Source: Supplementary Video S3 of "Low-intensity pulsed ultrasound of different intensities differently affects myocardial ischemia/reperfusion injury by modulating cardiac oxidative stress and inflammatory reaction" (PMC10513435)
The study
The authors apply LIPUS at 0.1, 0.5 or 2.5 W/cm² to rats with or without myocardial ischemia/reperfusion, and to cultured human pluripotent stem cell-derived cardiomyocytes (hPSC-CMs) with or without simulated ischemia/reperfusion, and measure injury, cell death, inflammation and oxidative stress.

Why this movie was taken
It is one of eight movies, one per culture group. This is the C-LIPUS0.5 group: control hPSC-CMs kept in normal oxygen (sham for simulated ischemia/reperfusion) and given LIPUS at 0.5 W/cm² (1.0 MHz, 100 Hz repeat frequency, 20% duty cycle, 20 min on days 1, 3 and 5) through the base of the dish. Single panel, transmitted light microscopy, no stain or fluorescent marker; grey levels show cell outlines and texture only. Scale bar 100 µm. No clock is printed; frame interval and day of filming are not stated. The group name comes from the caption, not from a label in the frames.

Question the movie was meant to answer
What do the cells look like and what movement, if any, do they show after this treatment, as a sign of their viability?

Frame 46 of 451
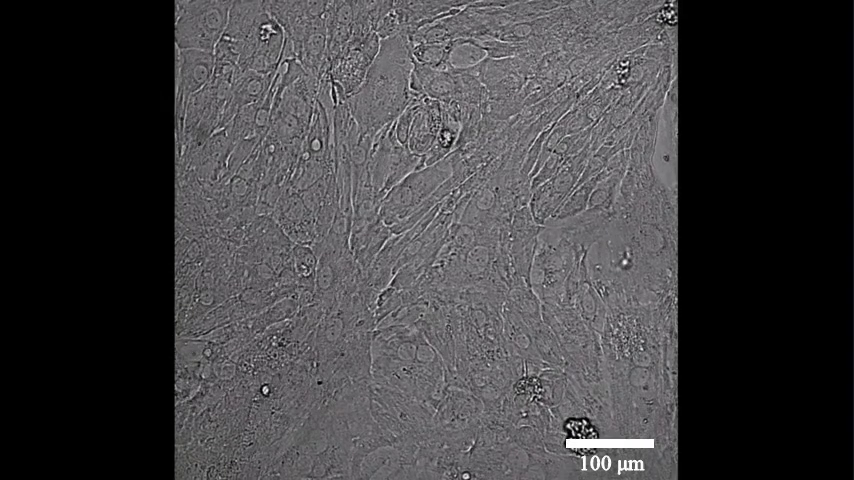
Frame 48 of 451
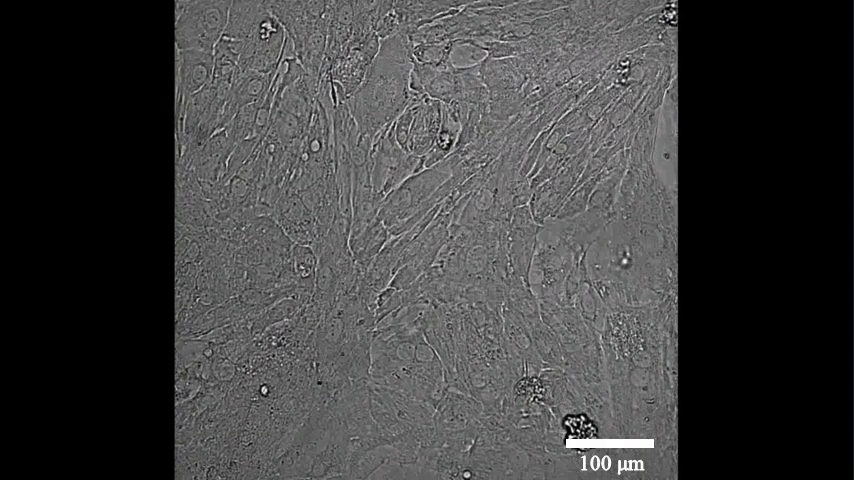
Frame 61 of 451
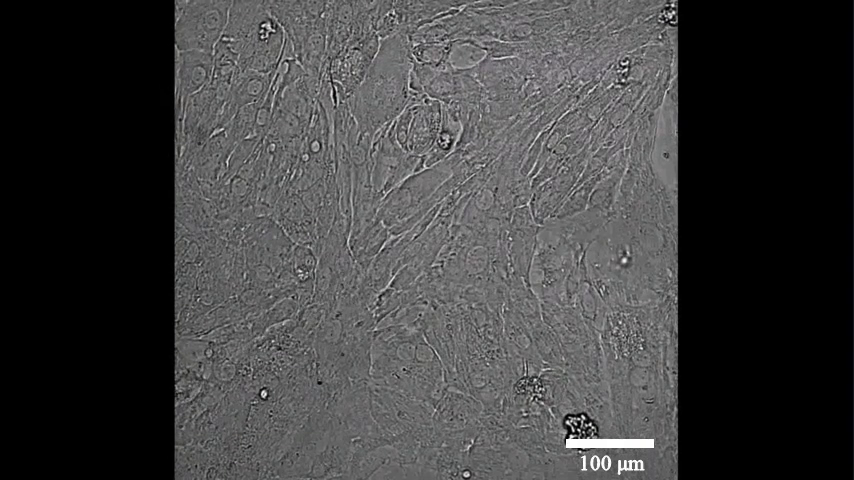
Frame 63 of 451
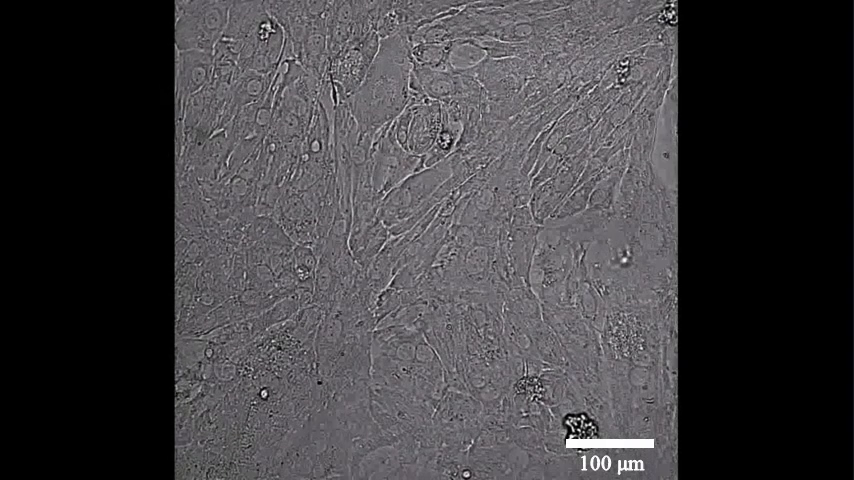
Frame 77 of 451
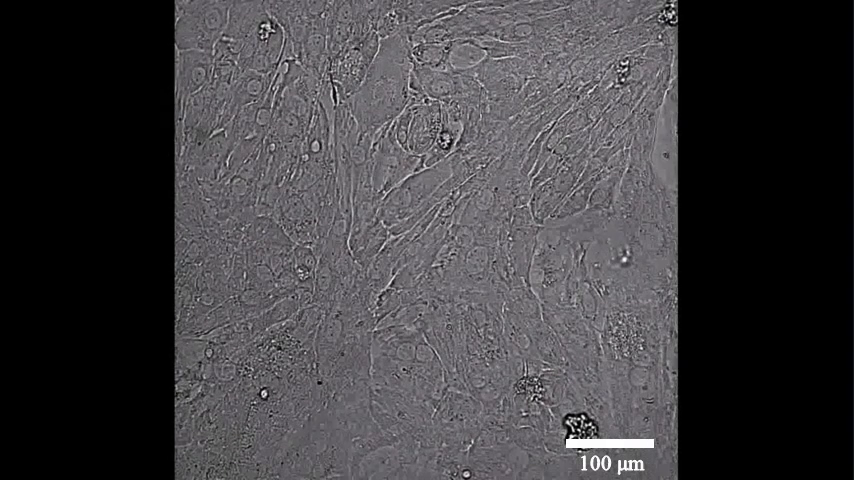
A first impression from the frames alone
The elongated bundle contracts strongly only on every other beat. Seen: dark creases, blurred nuclei and an end clump drawn in by about 3 µm mark the odd beats (clear in the close-ups at 78, 151, 219 and 283). The same cells stay smooth at 46, 117, 183, 256, 322 and 386 while the lower-left cells shorten or are still shortened. Known: myocytes can show 2:1 conduction block or calcium alternans. Inference: crease visibility is nearly all-or-none, which leans toward missed excitation, but buckling has a threshold, so graded alternans could look the same.

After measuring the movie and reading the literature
Some heart-cell patches skip every second beat
In one dish of beating human heart muscle cells, a bundle shortens on every other beat and is stretched on the beats between, another patch does the reverse, and alternating patches also occur in the untreated control dish.

What cannot be settled comes first: whether the bundle misses excitation or is excited but barely contracts needs voltage or calcium imaging, which this movie lacks. I put missed excitation at about 50 %.

What is seen is firm for the bundle. Over 14 beats its core shortens by 2.0-2.3 % on 6 of 7 odd beats (0.82 % on the seventh) and by at most 0.34 % on 7 of 7 even beats. Area strain is about -3 % on most odd beats; on every even beat there is a stretch of 1.55-1.93 %. The creases at 78, 151 and 219 fit this. Compression is not the cause: three odd and three even beats begin at the same point of the file's 15-frame jump cycle, and only the odd ones contract.

The lower-left cells move on all 14 beats. A second patch near (500,384) contracts only on even beats, though unevenly, and passive movement is not excluded there. Across the field 32 of 168 overlapping windows alternate, against at most 11 with shuffled labels; non-overlapping windows agree at seven of nine grid offsets and tie the shuffled maximum at two.

Net stretch on the skipped beats favours no active contraction in the bundle. Several measurements point the other way, to graded alternans: the half-sized odd beat at 346, possibly clipped by held frames; an 18 % alternation in the lower-left cells; the uneven second patch; and a control-dish site whose weak beats grow from 0 to -2.7 %. Stretch is also not general: the strongest site in S2 shows only 0.5 %, and two control windows stretch equally on strong beats.

Alternating patches occur in 2 of 5 other movies, the untreated control (S1) and 0.1 W/cm2 (S2). They were not found in S4 or S7, and S5 gave two weak, overlapping cases. So ultrasound is not required. With one movie per group, no dose or injury effect can be claimed; S6 and S8 were not opened.

The paper says only 'synchronous pulsation', with no difference among the first three groups. Figures 2, 4, 6 and 8, which carry the cell data, plot no beating. The nearest paper opened shows islands of opposite-phase alternans in fast-paced, poorly coupled rat monolayers; isoproterenol-induced alternans is known in human sheets. What is left as new is one clear unpaced human case seen as contraction against stretch, plus two looser cases: a new example of a known kind.

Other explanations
1. Severe calcium/action-potential alternans with patches of opposite phase (about 43 %). For: half-sized beat 11, graded opposite patch, drifting S1 site, 18 % alternation of lower-left cells. Against: at most 0.34 % core shortening and net stretch on 7 of 7 even beats.
2. Passive movement only, bundle compressed by neighbours on odd beats (about 3 %). Against: both ends converge, the core area shrinks about 3 %, creases lie inside the bundle. For the smaller patches, including (500,384) and many S1/S2 windows, passive movement is not excluded.
3. Compression artefact (about 1 %). Against: beats at matched jump phase still differ; phase does not alternate with period 2.
4. Focus change or drift (about 1 %). Against: local, opposite in sign in different patches, returns to rest between beats.
5. A separate slower pacemaker in the bundle, entrained 1:2 (a few %, counted with the 2:1 class). Not separable here; 7 of 7 odd field beats are matched.
6. LIPUS effect (below 5 % as a requirement). Against: alternation in C-sham. Whether dose changes its frequency is not testable with one movie per group.

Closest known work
Nearest: PMC4829862 (opened in part): islands of opposite-phase action-potential alternans in neonatal rat monolayers with myofibroblasts and reduced connexin43. Same: patches of opposite phase in a heterogeneous sheet. Differs: rat, fast pacing, voltage mapping, no contraction or stretch in the passages read. Left as new: contraction against stretch in an unpaced human PSC-CM dish with no drug reported.
PMC11666346 (opened in part): contractile and calcium alternans in hiPSC-CM sheets, including spontaneous beating, induced by isoproterenol. Differs: drug-induced, whole-sheet force, spontaneous S/L ratio 0.71.
PMC5583397 (opened in part): convergence maps separate active from passive areas in iPSC-CM cultures; unsynchronised centres at distinct frequencies. Differs: no locked 2:1 in the passages read. It also says contractile centres are ringed by passive divergence, which fits stretch beside active cells.
PMC12900431 (opened in part): 2:1 locking in a model with sinus and ectopic pacemakers. Differs: not local patches.
PMC9541716: no match to my words. LIPUS/alternans search: nothing matching.

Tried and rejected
Dense optical flow gave spurious 10-20 px jumps at some frames; replaced by patch correlation with limited range. Displacement alone could be passive drag, so area strain was added. The top-left clump track was unreliable (correlation about 0.4). Propagation timing was not attempted because held frames blur onsets. Beat intervals did not clearly alternate. The S2 onset at 423 (15 frames after 408) was left out as a possible split or early beat. By eye, S2 and even-phase patches are too subtle in stills; they rest on tracking. My earlier claim that skipped patches in general are stretched by neighbours was withdrawn after a check: 21 of 32 (main), 12 of 15 (S1) and 17 of 38 (S2) alternating windows stretch over 1 % on weak beats, and some stretch as much on strong beats.

